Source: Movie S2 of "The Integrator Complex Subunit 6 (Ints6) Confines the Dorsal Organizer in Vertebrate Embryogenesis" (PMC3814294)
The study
The authors isolated p18ahub, a recessive maternal-effect mutation in zebrafish that changes an amino acid in Ints6 (Integrator Complex subunit 6). They study early development and body patterning in embryos laid by homozygous mutant females, called p18ahub mutant embryos whatever the father's genotype.

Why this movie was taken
To follow the morphology of living mutant embryos over time, including epiboly, the process in which blastoderm cells move over and enclose the yolk cell. A single field holds six p18ahub mutant embryos, with no wild-type embryo for comparison. Images come from a Leica MZ12.5 dissecting microscope with a colour camera; no fluorescent marker or stain is described. Embryos are mounted in 0.3% low-melt agarose at room temperature under constant illumination. Images were taken every 5 min, starting at a mid-blastula stage; the methods give early somitogenesis as the end of imaging. No clock or scale bar is visible in the supplied frames, and no scale is given.

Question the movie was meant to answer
How does the shape of each embryo change over time, and do the six embryos behave alike?

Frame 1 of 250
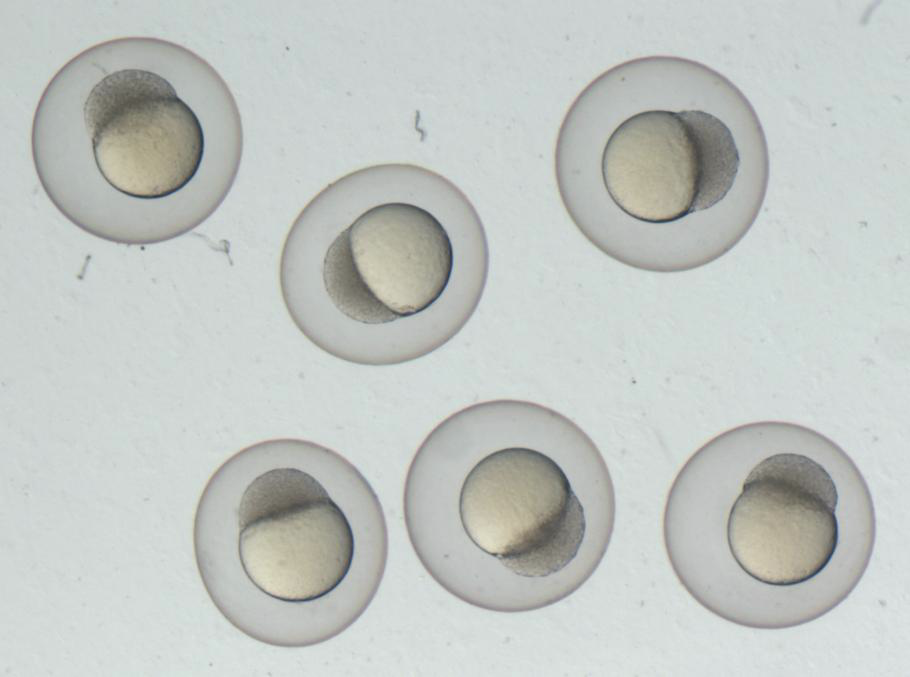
Each embryo is a cap of dividing cells, the blastoderm, perched at the animal pole of one large yolk cell, and a clear chorion surrounds the pair across a fluid-filled space. In normal zebrafish the blastoderm has a thin epithelial enveloping layer over loosely packed deep cells, and at its base marginal cells fuse with the yolk cell to form the yolk syncytial layer. In epiboly, the yolk pushes up into a doming blastoderm, deep cells intercalate radially, and the syncytial layer's microtubules and actomyosin help draw the margin to the vegetal pole. Gastrulation movements meanwhile build the body axis.

Maternal RNAs and proteins run development until the zygotic genome takes over around the mid-blastula. These mothers supplied altered Ints6, part of the Integrator complex, which in other systems processes small nuclear RNAs and regulates transcription. The movie asks which later shape changes that maternal defect disturbs.

All six embryos are still blastulae before epiboly. Each blastoderm stands as a tall, finely granular mound, its many small cells scattering light, and meets the clearer yolk at an abrupt boundary with most of the yolk uncovered. They differ mainly in how they lie, so no defect is evident yet, although there is no wild-type embryo for comparison.

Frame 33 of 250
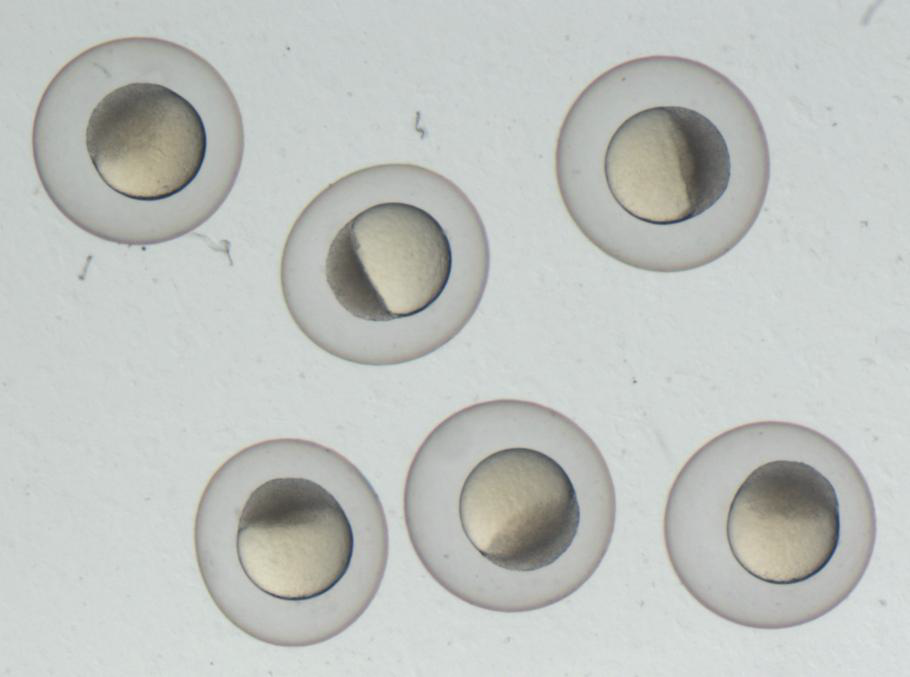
The blastoderms are compacting from high mounds into low caps, as a blastula does on passing from high to sphere stage. Most of this rounding happens in roughly the first 80 minutes: the notch between cells and yolk fills out and each embryo approaches a single smooth sphere. Continued division into smaller cells, with tighter adhesion and tension in the enveloping layer, probably draws the cap down. The blastoderms also look darker, perhaps because smaller, closely packed cells scatter more light.

Over the remaining 80 minutes or so the margin gains little ground, and much of the yolk is still bare. In the most side-on embryo the boundary stays nearly straight, with no clear yolk dome; in several others it blurs, which could be early doming or simply a tilted view. In the study's companion movie, wild-type embryos that start from similarly tall blastoderms already have yolk doming into the cells after a similar number of frames. Epiboly is therefore probably late here, assuming both movies share the same frame spacing and temperature. All six have rounded up similarly.

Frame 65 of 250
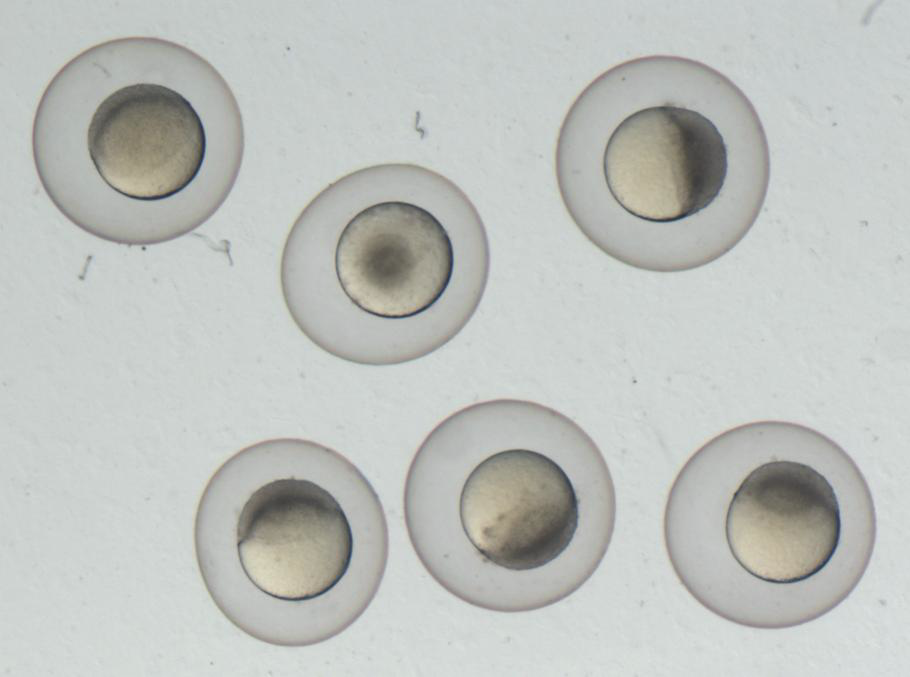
The six embryos are beginning to diverge, and epiboly is still hardly advancing. Doming, the first step, may be starting late in at least two of them: over the last 80 minutes or so the yolk rises into the blastoderm, leaving a dark crescent of cells over an arched boundary. Yet much of the yolk stays bare, and in another embryo the boundary remains nearly straight. Wild-type embryos in the companion movie have thin sheets reaching around mid-yolk or beyond at a similar frame, so epiboly here is probably slow rather than merely cool.

The embryo that lay most side-on first loses its even margin and opens a bright cleft between cells and yolk, then within about an hour shows a dark disc ringed by clear yolk. It rolls, because over about an hour its dark cap swings smoothly from the edge of the yolk to the centre. Its cells probably also draw together: seen side-on the cap spanned about four fifths of the yolk's width, but the disc spans only about half, although the cap's thin rim may be hard to see face-on. A neighbour gathers dark clumps near its margin, perhaps loosened cells or aggregated yolk cytoplasm. The cleft suggests a weak blastoderm–yolk junction in the first embryo; the clumps alone do not show one in the second.

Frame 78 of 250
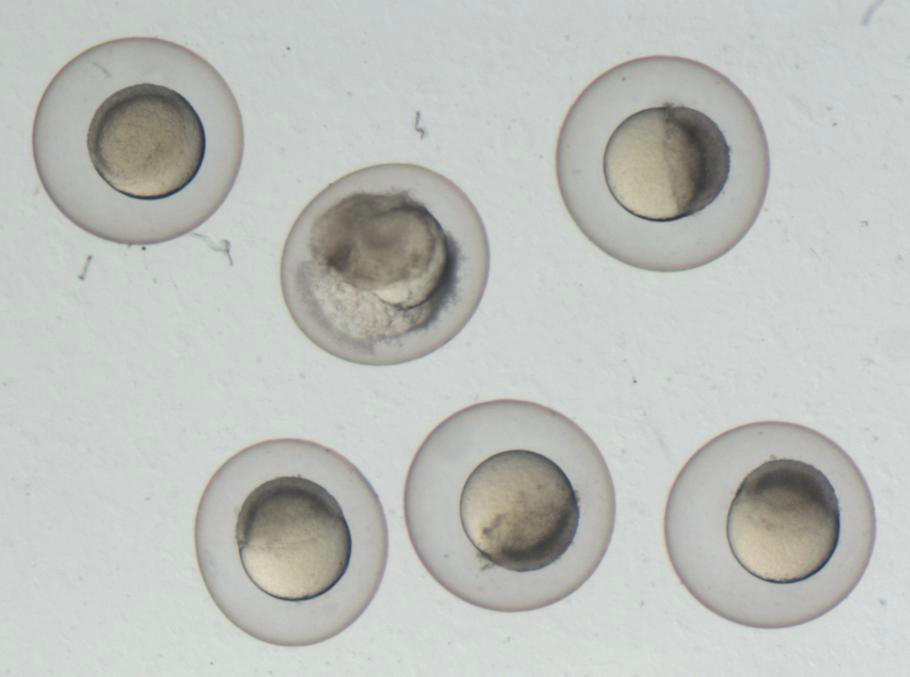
One embryo dies in this interval, losing first its blastoderm and then its yolk cell. Over about 30 minutes its dark central disc fades, so the cells probably spread or loosen. Within the next 15 minutes, ragged cell masses spill off one side while the yolk still keeps a smooth outline. By the end the yolk has burst as well, and coarse granular yolk fills much of the space inside an intact chorion. This order suggests that cell cohesion or attachment fails before the yolk membrane ruptures; a mutant in the companion movie likewise loses its clump of cells before its yolk breaks up. In another maternal mutant, *betty boop*, a constricting margin bursts the yolk at half epiboly (PMC2652113), but this embryo shows no waist, so that explanation fits it poorly.

The other five survive. Doming continues: in at least two, the yolk bulges further into the blastoderm, yet the margin advances by only a few per cent of the embryo's length. Two margins are turning ragged, one with loose material protruding beyond the surface. Cells may be loosening at these edges, but neither blastoderm is coming away from its yolk.

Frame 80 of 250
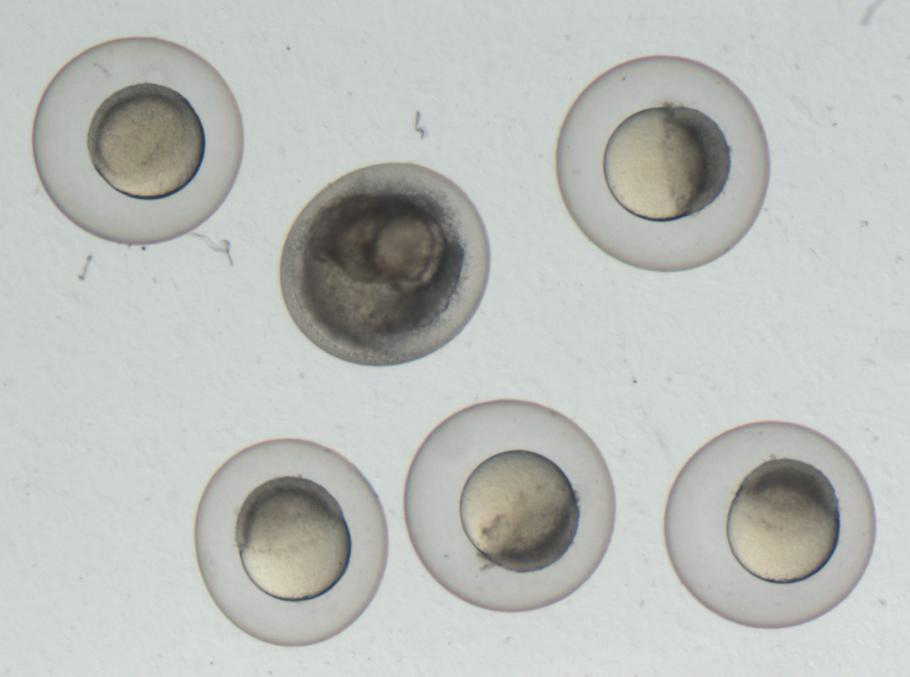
The dead embryo's yolk cell goes on emptying inside the chorion, and within 10 minutes the spilled contents turn from a pale, coarse mass into a dark cloud. Fine granular material first spreads as a fringe around the remains, then reaches the chorion along much of its inner face, while the rounded yolk remnant shrinks to a small ball. So the rupture seen earlier was the start of the leak rather than its end.

The darkening probably comes from yolk proteins, which are poorly soluble at low salt, precipitating as they meet the dilute perivitelline fluid, so that they scatter transmitted light. Dispersing platelets and lysing cells could add to it. The chorion keeps its shape and holds the debris in, so it is the embryo that failed and not its envelope.

The other five show no clear change: their margins neither advance nor shed obvious new material. Collapse after rupture is thus far faster than epiboly in the survivors.

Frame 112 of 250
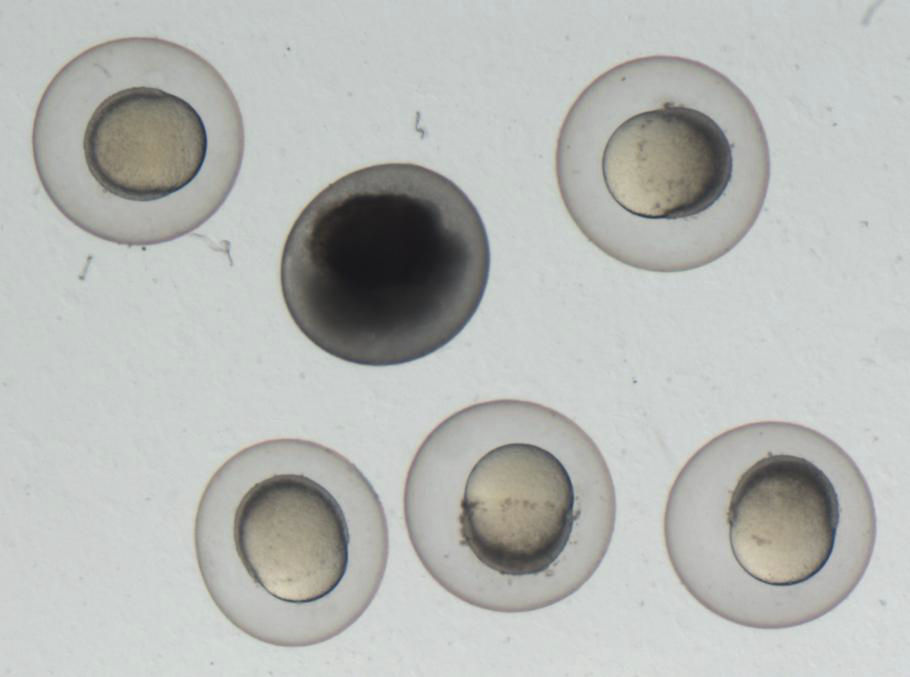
Epiboly is now under way in the survivors, slowly and unevenly. Over about 160 minutes, the clearest side-on embryo draws its thick blastoderm into a thinner sheet reaching well down the yolk flanks, and another now shows a thin rim of cells around much of its yolk. Radial intercalation of deep cells probably thins these sheets while the syncytial layer pulls the margin vegetally. In the other three, the thick sheet ends just past mid-yolk in profile and the animal side stays thicker. Yet in two of these, dark clumps on the surface move from about halfway to about two thirds of the way toward the vegetal pole, so an edge is advancing there too. It may be a thin leading edge running ahead of the deep cells, though tilt could exaggerate the gap.

Several embryos lengthen, and the uncovered yolk bulges beyond the margin. A contractile marginal band squeezing the yolk could do this, though tilt contributes. The raggedest embryo turns, revealing dark clumps strung along its margin and loose material on its blastoderm. Cells are probably being shed there, but the blastoderm stays attached, so wholesale failure of the blastoderm–yolk junction looks unlikely in the survivors.

The dead embryo becomes opaque within about an hour, then barely changes, as if precipitation were nearly complete.

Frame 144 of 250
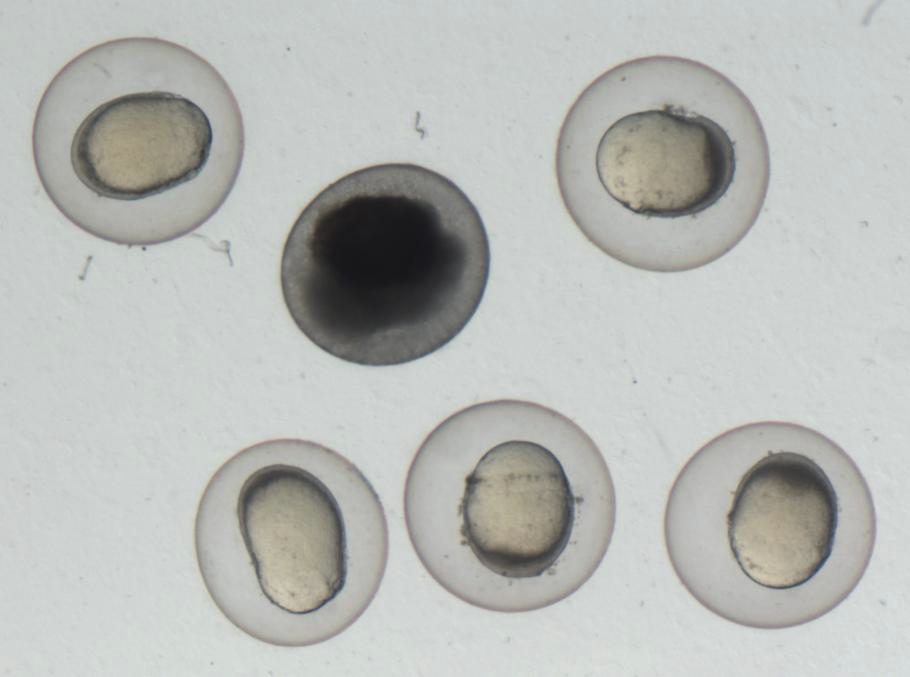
The five survivors are pushing epiboly past mid-yolk while squeezing the yolk. In the raggedest embryo, the line of dark clumps travels with the margin from just over half to nearly three quarters of the way from animal to vegetal pole in 160 minutes, and clumps in two other embryos move vegetally too, so these blastoderms still spread despite probable shedding. The raggedest embryo's neighbour with the smoother outline steadily lengthens and narrows, then gains a waist above a rounded plug of bare yolk. An actomyosin band in the syncytial layer, which helps close the margin in normal fish, probably tightens faster than the sheet advances. In *betty boop* maternal mutants, such premature constriction bursts the yolk (PMC2652113).

Progress is uneven. Two more embryos elongate, and in one of them the sheet now lines most of the flanks. The fifth, in its last few minutes, develops a dent on one flank. The dent lies well behind its leading clumps, and a clear gap opens over it beneath a thin film. The underlying cells or yolk surface are therefore pulling in while an outer layer, probably the enveloping layer, stays stretched across. Dark caps persist at several animal poles, so deep cells there may be thinning poorly. None of the five has lysed.

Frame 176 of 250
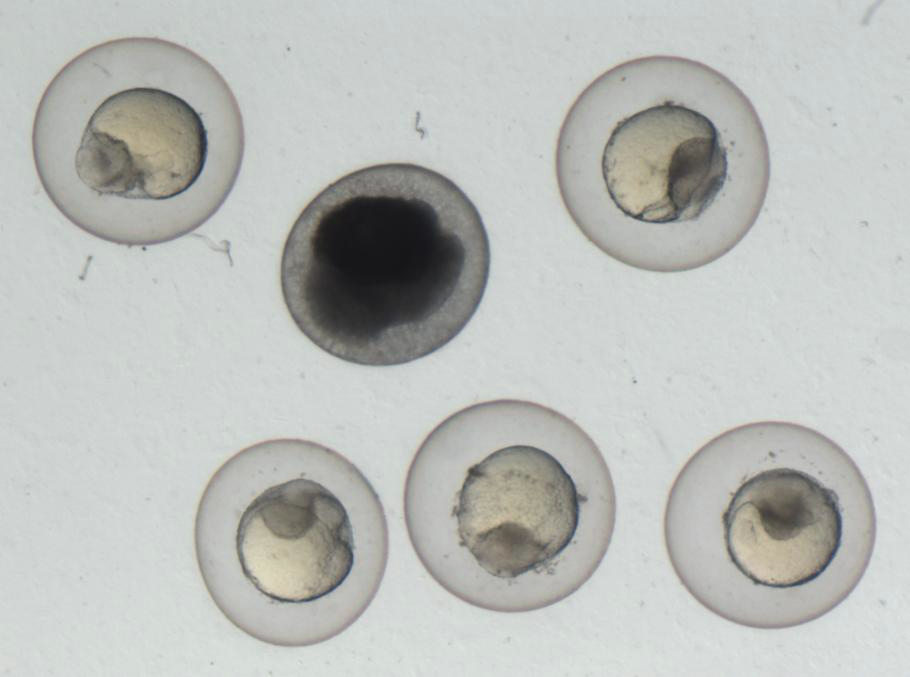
All five survivors now fail at epiboly, their blastoderms collapsing back toward the animal pole. In each, a waist or one-sided notch deepens and sweeps animalward, yolk bulges past it, and the bare yolk rounds into a smooth sphere while the cells fold into a paler, translucent clump. The embryo that was already notched goes first and the smooth, elongated one whose sheet lined most of its flanks goes last, all within a little over two hours; most of each collapse takes under an hour. Probably the yolk cell's actomyosin band tightens until the sheet tears or slips off, though blastoderm contraction or failing adhesion could contribute.

The outermost layer does not simply follow. In the notched embryo a thin clear film spans the deepening furrow, and translucent film remains over the withdrawn cells in others. In the raggedest embryo and in two more, the dark clumps also stay far down the yolk while the cells withdraw. The clumps therefore probably mark a yolk-cell or enveloping-layer edge, with the deep cells pulling away beneath it.

The yolk stays contained in all five, unlike in the dead embryo, but in the raggedest one it turns finely granular in the last half hour or so. Failure of attachment is again plausible, and it may also have shaped the first casualty's dark disc. No body axis is recognisable, whereas wild-type embryos in the companion movie have a head and tail bud well before this frame.

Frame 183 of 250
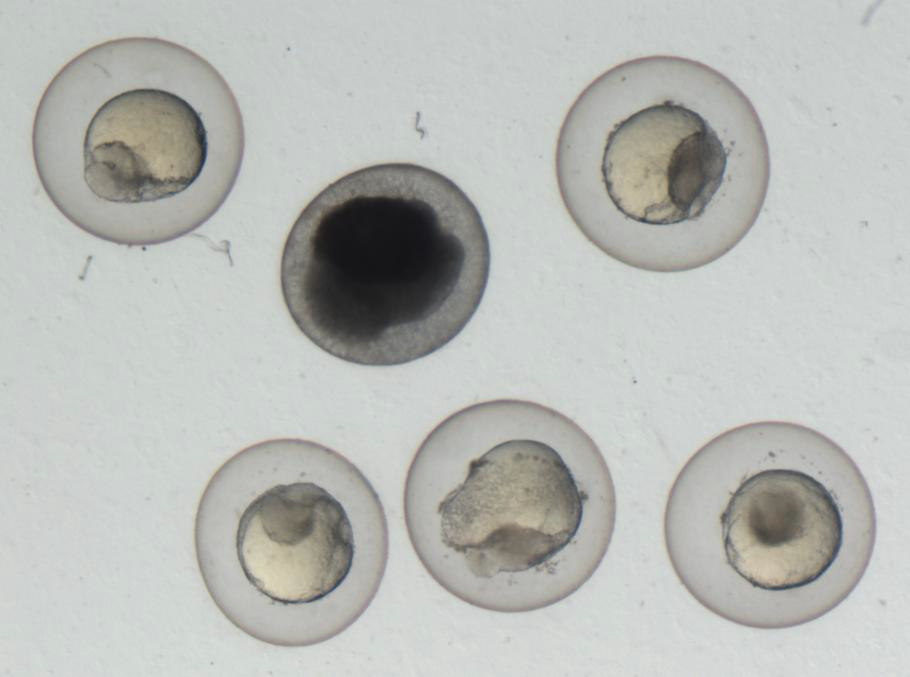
The raggedest embryo's yolk cell is giving way, making it the second of the six to fail this way. Over the first 15 minutes or so its already speckled yolk only grows slightly more granular. In the next 20, a coarse, granular bulge swells from one flank and its edge turns ragged, probably as the yolk membrane breaches. The bulge forms between the clump line and the withdrawn cells, on yolk the blastoderm had vacated, while the vegetal dome stays smooth. Loss of cover combined with residual cortical tension could explain that site, though a weak or dying yolk membrane is possible. The cells are still a coherent mass when the bulge appears; only in the last 5–10 minutes does pale material spill out beside them at the animal pole. Unlike in the first casualty, then, cell loosening need not come first.

In the other four, the yolk remains contained. One draws its protruding clump back within a rounder outline, suggesting constriction is relaxing. In another the blastoderm rounds into a dark disc, which fits the idea that the first casualty's disc was partly retraction. The dead embryo is unchanged.

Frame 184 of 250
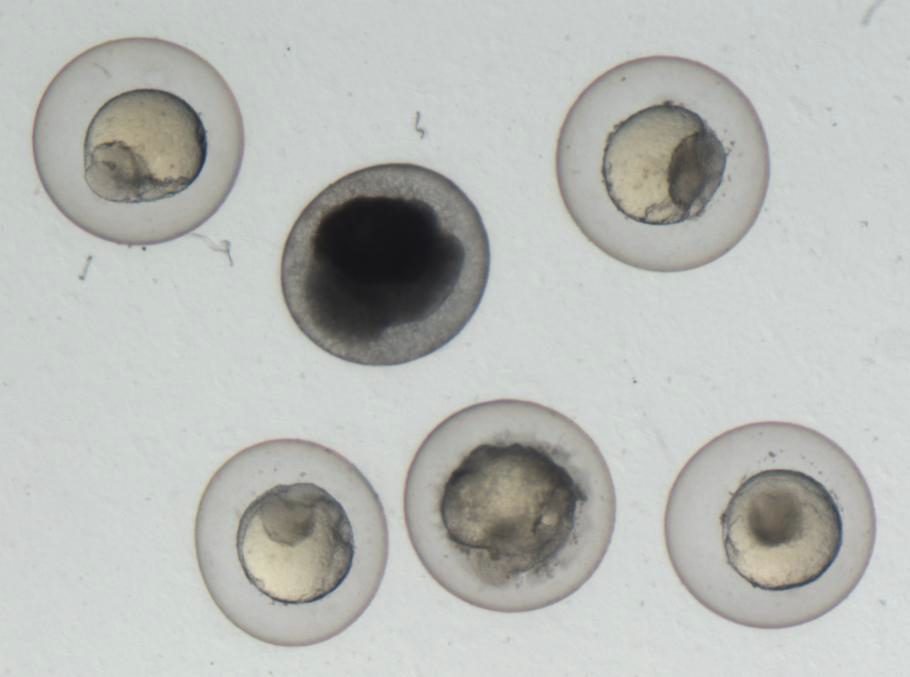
The raggedest embryo's yolk cell now ruptures outright, turning the local breach into a general collapse within a single 5-minute interval. The smooth vegetal dome and the notch beside the flank bulge are gone, leaving a rounder, coarse mass with a dark, broken rim, and a hazy fringe spreads into the perivitelline space, mostly around the former dome and the adjoining flank. Once the membrane gives way, the cortex can no longer hold the constricted shape, and the escaping yolk is probably beginning to precipitate, as it seemed to in the first casualty.

The blastoderm loses its sharp outline too: only a blurred dark patch and a pale, fraying clump remain, and the clump line can no longer be traced. Cell cohesion therefore fails with or just after the yolk here, though overlying debris may hide intact cells. The chorion holds.

The four other survivors are unchanged, so this rupture reflects that embryo's own failure rather than a sudden change affecting the whole field.

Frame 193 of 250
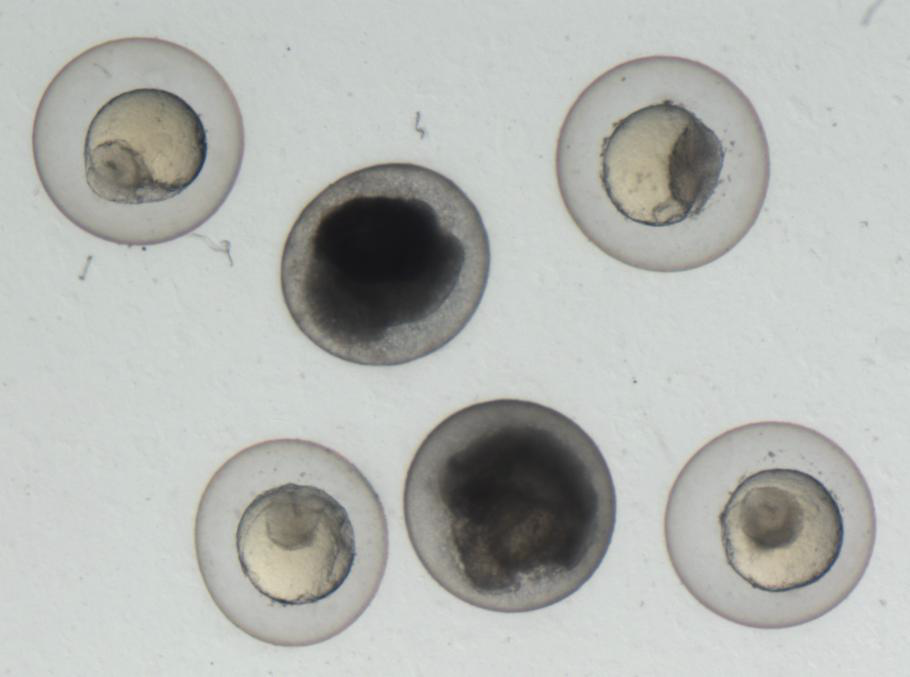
The second casualty empties and sets into an opaque clot, repeating the first embryo's sequence. Its yolk cell keeps part of a rounded outline for about 10 minutes while contents pour from one side; by about 15 minutes, coarse yolk and cell debris fill most of the chorion and no blastoderm can be recognised. Darkening then dominates over the next 30 minutes, clouding the perivitelline fluid too, while the coarse mass stops spreading and leaves a granular gap on one side. This two-step course, fast mechanical release then slower darkening, fits yolk protein precipitating in the dilute fluid. The repeat suggests it is a general consequence of rupture, which says little about what triggers it.

The other four keep clear, intact yolk and show no renewed epiboly. In one, the dark disc of retracted cells broadens slightly and becomes paler and ringed, so the collapsed blastoderm is probably still rearranging or loosening, though a small roll could look similar.

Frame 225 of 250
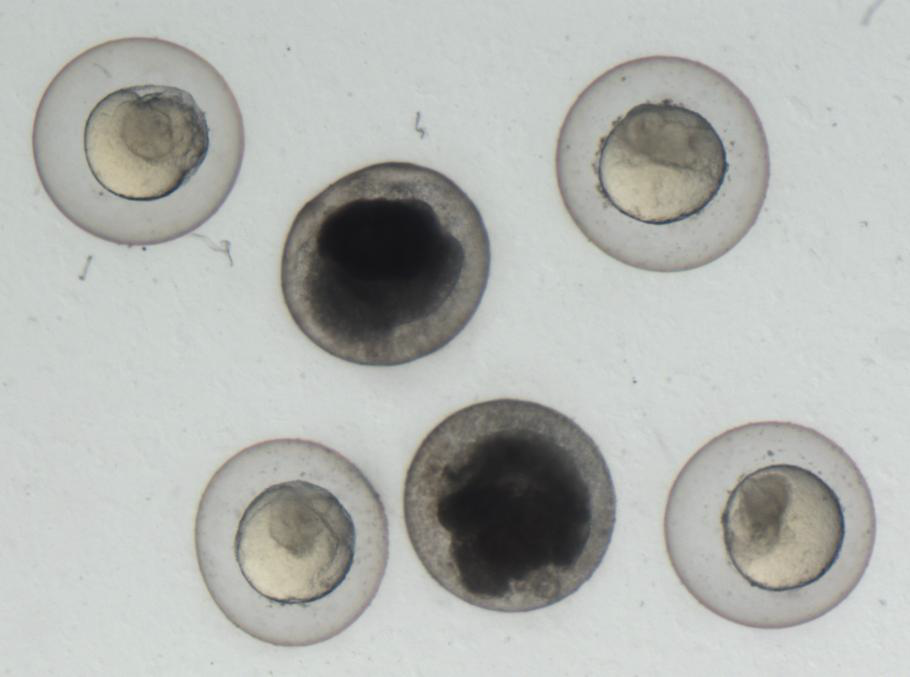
The four survivors stay alive in appearance but stalled: their yolk remains clear and contained, yet no blastoderm resumes closing over it. Two of them roll, which accounts for the largest changes. One flips within a single 5-minute interval, bringing its dark, edge-on cap into a broader oblique view; a change that abrupt is not renewed spreading. The other rolls over roughly 80 minutes, carrying its clump across the yolk. The clump keeps its rounded, pitted form and a translucent, wrinkled border, perhaps loosened enveloping layer, so its cells still cohere and remain attached. Shifting cell mass could unbalance the embryos and turn them.

In a third, the disc gradually becomes a tapered patch with a frayed tail, which suggests that cells are slowly rearranging or loosening from it, though tilt contributes. The fourth changes little. After nearly 19 hours, none has a recognisable axis or somites.

In the second casualty, the clot darkens and sharpens while the surrounding haze turns coarser and grainier without clearing, probably as suspended precipitate aggregates.

